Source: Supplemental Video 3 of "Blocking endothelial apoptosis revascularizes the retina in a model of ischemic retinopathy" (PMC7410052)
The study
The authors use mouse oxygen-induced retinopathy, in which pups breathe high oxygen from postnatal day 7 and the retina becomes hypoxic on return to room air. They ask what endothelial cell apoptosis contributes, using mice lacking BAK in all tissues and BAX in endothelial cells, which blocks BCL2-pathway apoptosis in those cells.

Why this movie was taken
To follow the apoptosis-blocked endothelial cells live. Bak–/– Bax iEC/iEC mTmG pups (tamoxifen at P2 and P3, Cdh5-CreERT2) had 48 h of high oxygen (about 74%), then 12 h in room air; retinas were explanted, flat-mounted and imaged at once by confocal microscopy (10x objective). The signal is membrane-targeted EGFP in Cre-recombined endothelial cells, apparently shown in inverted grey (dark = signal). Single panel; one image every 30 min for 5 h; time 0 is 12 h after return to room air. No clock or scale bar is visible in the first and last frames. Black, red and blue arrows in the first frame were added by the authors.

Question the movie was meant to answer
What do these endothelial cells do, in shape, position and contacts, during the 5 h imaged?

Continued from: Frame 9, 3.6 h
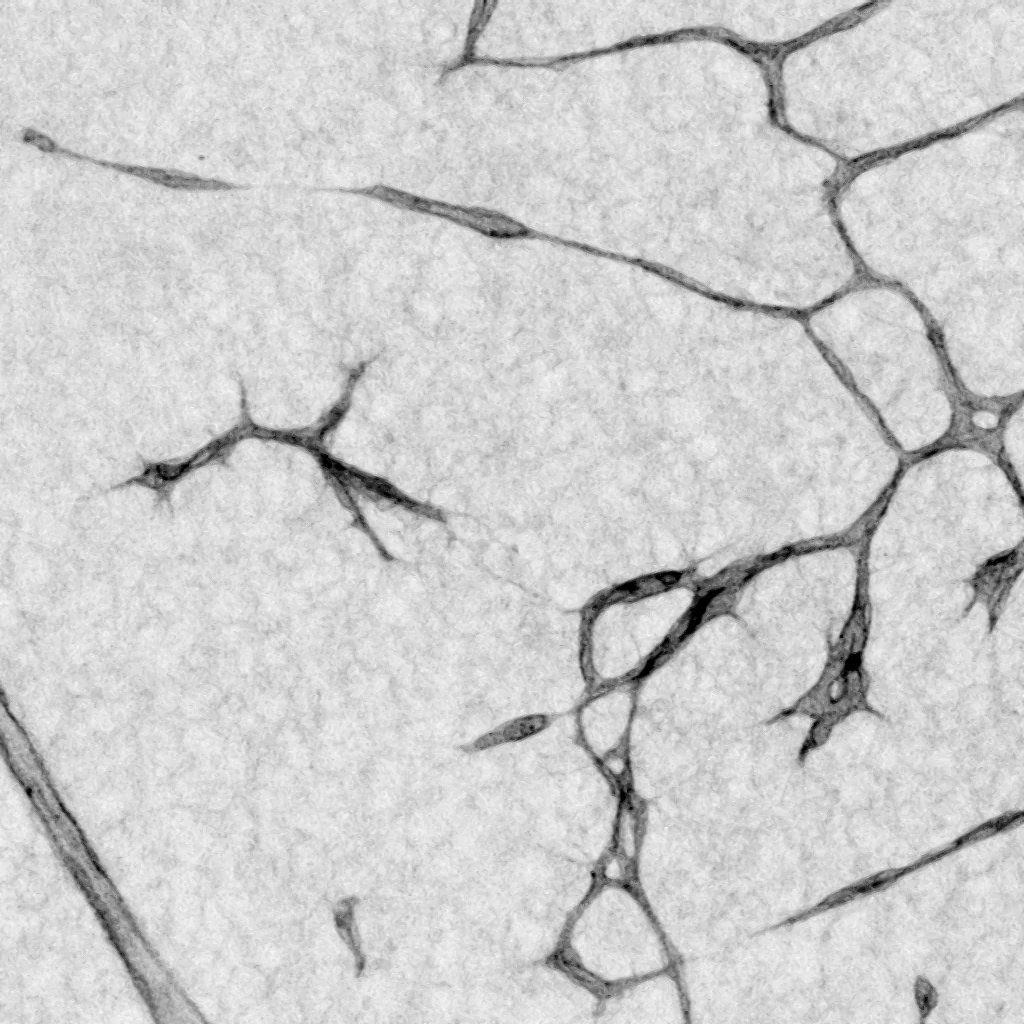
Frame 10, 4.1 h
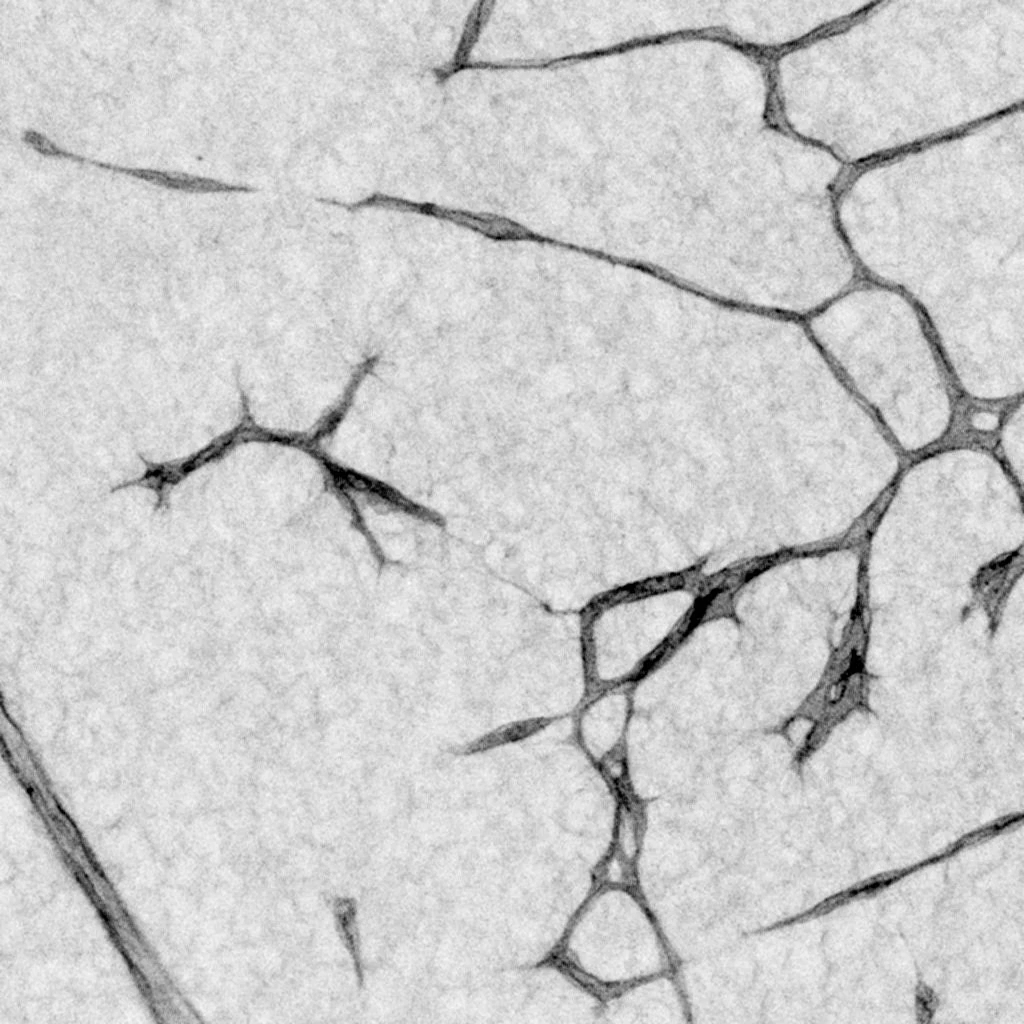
The folded loop and the detached island now appear to touch: the spike at the loop's corner has grown into a longer process with a knobbed tip, meeting the fine strand from the island's leg without a visible break. The corner has also become more angular. Both cell groups are probably building this link, perhaps with light tension, but the strand has not thickened and no cell body has followed it, so it looks like a first filopodial contact.

Across the spindle gap, both cells have put more membrane forward. The detached partner's tip has advanced, and the connected spindle's fine tip has thickened into a kinked filament, so the space between the solid ends shrinks by about a third. The faint stretch beyond them is gone, so last interval's near-bridge did not hold.

In the blind cluster, membrane now links two protrusions at the tip and encloses a small opening, resembling a loop in the making, with no evidence of a lumen.

The attached single cell has slimmed and stretched outward without breaking its link, which weakens the prediction of imminent detachment. The cell that had smoothed is spiky again.

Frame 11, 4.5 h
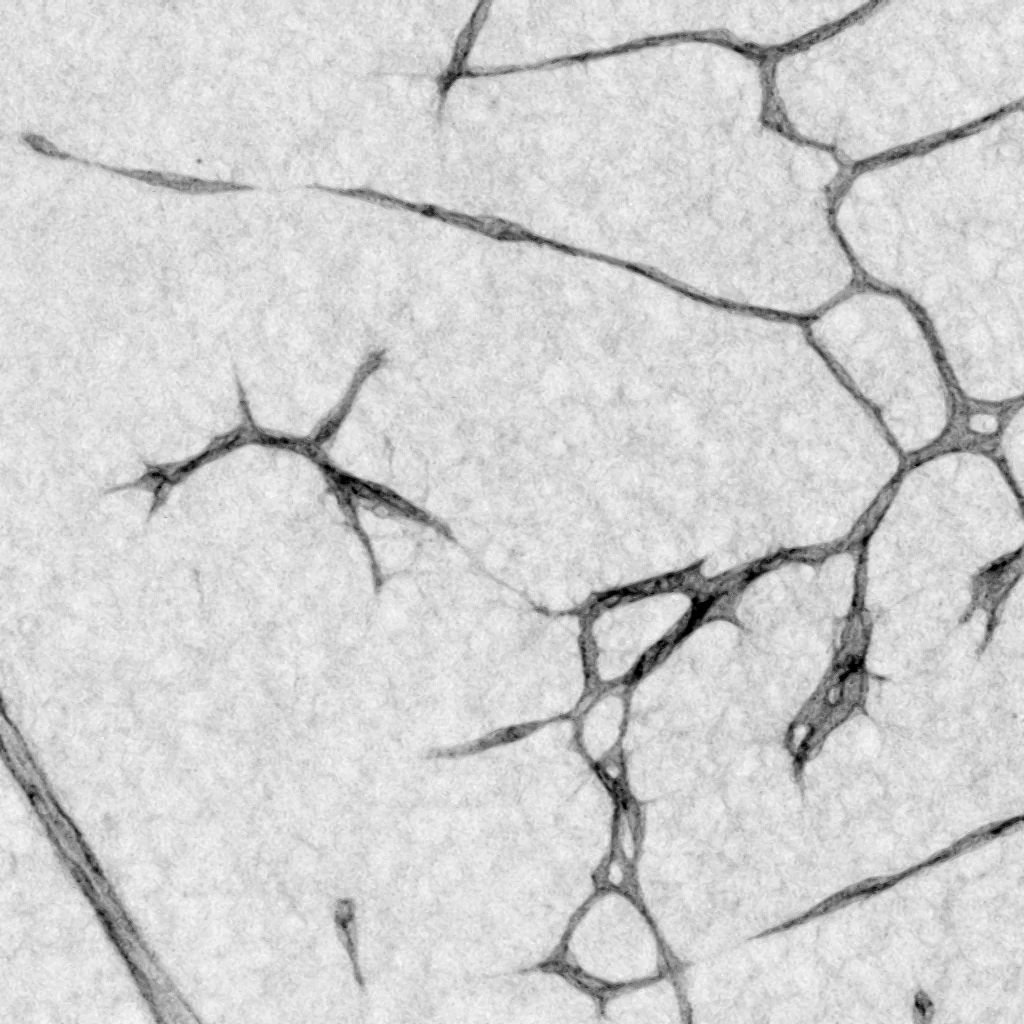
The detached island's cells are now following the contact they made. The leg has advanced along the strand toward the folded loop, shortening the thin stretch, while the loop's own process has persisted and looks slightly sturdier. This revises my 4.1 h reading that no cell mass had followed. The link is probably being stabilised by adhesion, though a junction or lumen remains unproven.

The attached single cell has stretched much further outward while its body barely moved, and its link now looks more continuous. This favours anchored elongation over the detachment I suggested at 3.6 h.

The connected spindle has straightened its kinked filament and edged it forward, narrowing the gap a little more while its partner holds still. In the blind cluster, thicker membrane surrounds the small tip opening and a nearby spike has withdrawn, consistent with consolidation.

Probing also continues in the connected network: the bent corner above the spindles has sent out a longer spike. The lower-right lone cell has lost its long process again, but part of it lies outside the field, so whether it has rounded cannot be judged.

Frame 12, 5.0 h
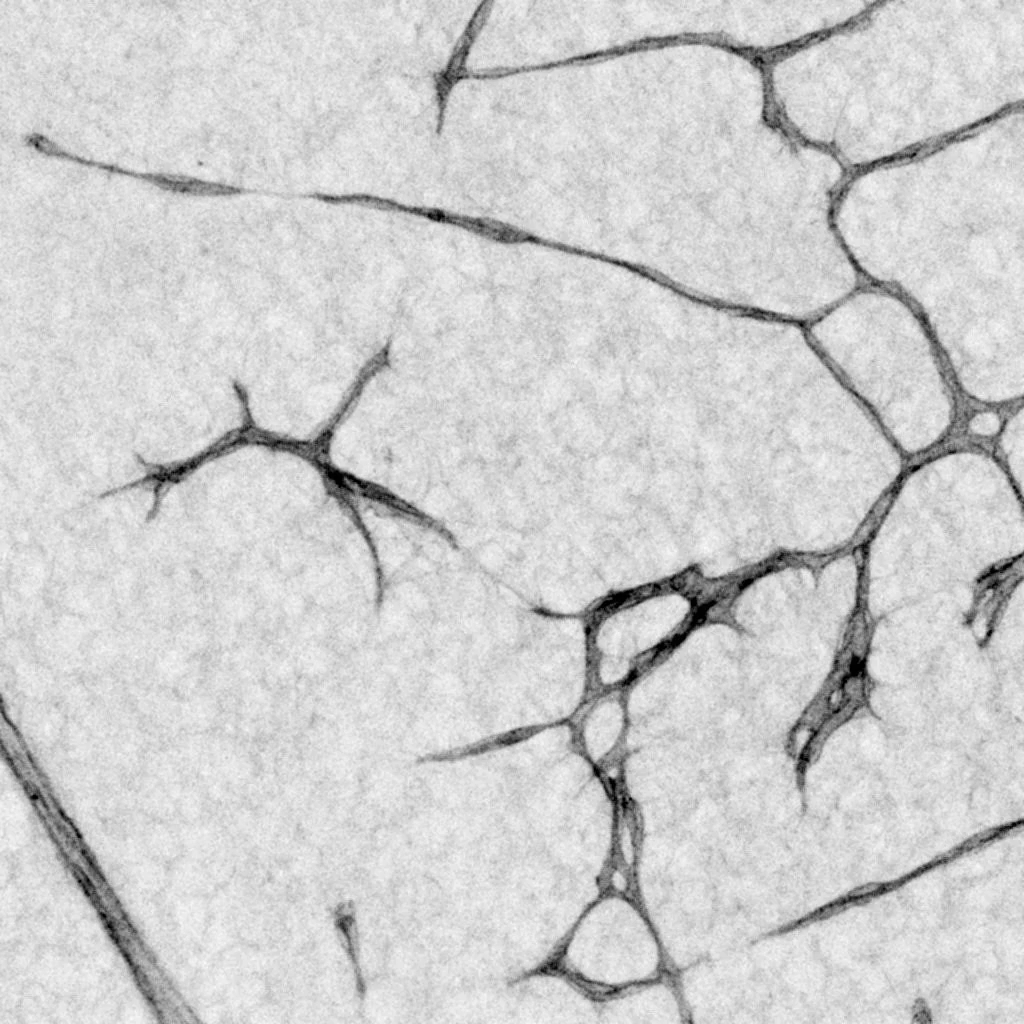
The endothelial cells finish the movie still strengthening some contacts and opening new ones. The loop's process toward the detached island has thickened and darkened, but the island's leg has not advanced and the stretch between remains hair-thin. Reinforcement now comes from the network side, and my 4.5 h reading of cells following the contact stands only as a partial step.

The blind cluster has lengthened its tip and now shows a long filament that nearly reaches the neighbouring blind tip, probably an early filopodial encounter. That neighbour has drawn its own two spikes together around a small opening, much as the cluster did earlier. Across the spindle gap a faint thread is continuous for the first time although the partner's tip has drawn back slightly, while its strand to the small round body behind it has thickened. The lower loop has put out a spike toward the tapered branch, which itself has stopped advancing. The island's back spike has shortened as its far tip and lower leg extended, so protrusion remains selective and reversible.

Over 5 h, the tracked cells survived without visible fragmentation, elongated, and began reconnecting. Mature junctions, lumens and perfusion remain undemonstrated, and without a control these behaviours cannot be ascribed to blocked apoptosis alone.

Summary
After high oxygen suppresses VEGF and capillaries regress, endothelial cells can be left outside the network. Blocking BAK/BAX apoptosis should let them persist until VEGF returns. At 0 h, membrane EGFP shows this state: a broken network, a detached multicellular island, separated spindles and round single cells. In the first 2 h, the cells mainly probed with fine, reversible processes, and the facing spindles came no closer. Between 1.8 and 2.7 h the single cells polarised, and one apparently attached to a nearby loop. It first moved toward the loop, then away, and from 3.6 h elongated outward while keeping its link. From 2.7 h the connected network also grew more fine spikes. The island branched, and its strand and a spike from the folded loop approached at 3.2 h, first appeared to touch at 4.1 h, and the loop's process was thicker by 5.0 h. The spindles narrowed their gap from about four rounded-cell diameters to about one and a half, with a continuous faint thread only at 5.0 h. Probably actin protrusion, guided by matrix and returning VEGF, drives this, but none of these was labelled. The opening image is shown twice, so the true times between the start and the end are probably up to 0.4 h earlier than labelled.

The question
The movie answers this partly. In shape, the cells change clearly: round singles become spindles or spiky cells (1.8 to 2.7 h), and the island branches and spreads by nearly a third (0.0 versus 5.0 h). In position, tips advance much more than cell bodies; the loop-attached cell shows modest movement both ways, and explant drift must be subtracted. In contacts, cells approach and apparently touch: single cell to loop (2.3 h onward), island to folded loop (4.1 to 5.0 h), tapered branch to lower loop only as a faint, inconstant strand (lost at 0.9 h, back at 2.3 to 2.7 h), and spindle to spindle only faintly at the end. Junctions, lumens and flow are not shown. Two companion movies show similar polarising singles and late links, but nothing in them identifies a control, so how much depends on blocked apoptosis cannot be said.

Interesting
1. The folded loop extends a process along the line of the island's strand before the two meet (3.2 to 5.0 h). Reconnection may be reciprocal, through contact signalling or a shared matrix sleeve. In rat mesentery, islands left by regression appear to rejoin regrowing networks, though single islands were not followed [PMC3655287]; in cornea, regrowth mostly ignored empty sleeves [PMC6863948]. I am confident of the growth, but unsure of the cause. Ablating the strand early, and staining afterward for collagen IV and VE-cadherin, would separate these.

2. Round cells stay nearly smooth for about an hour, then polarise, and at least one later loses and regrows a process. They may be viable but weakly adhered, awaiting a cue; explant injury could also wake them. The lag is clear in this field and round cells also polarise late in the companion movies, but few cells were followed. Varying the room-air time before explanting and blocking VEGFR2 or integrins would test this.

3. The wide vessel stays mostly smooth while capillaries grow spikes. Mural cover, Notch signalling or arteriovenous identity might restrain it. I am moderately sure of the difference, as fine spikes may escape the 10x objective. NG2 and arteriovenous staining, with Notch inhibition during live imaging, would test it.

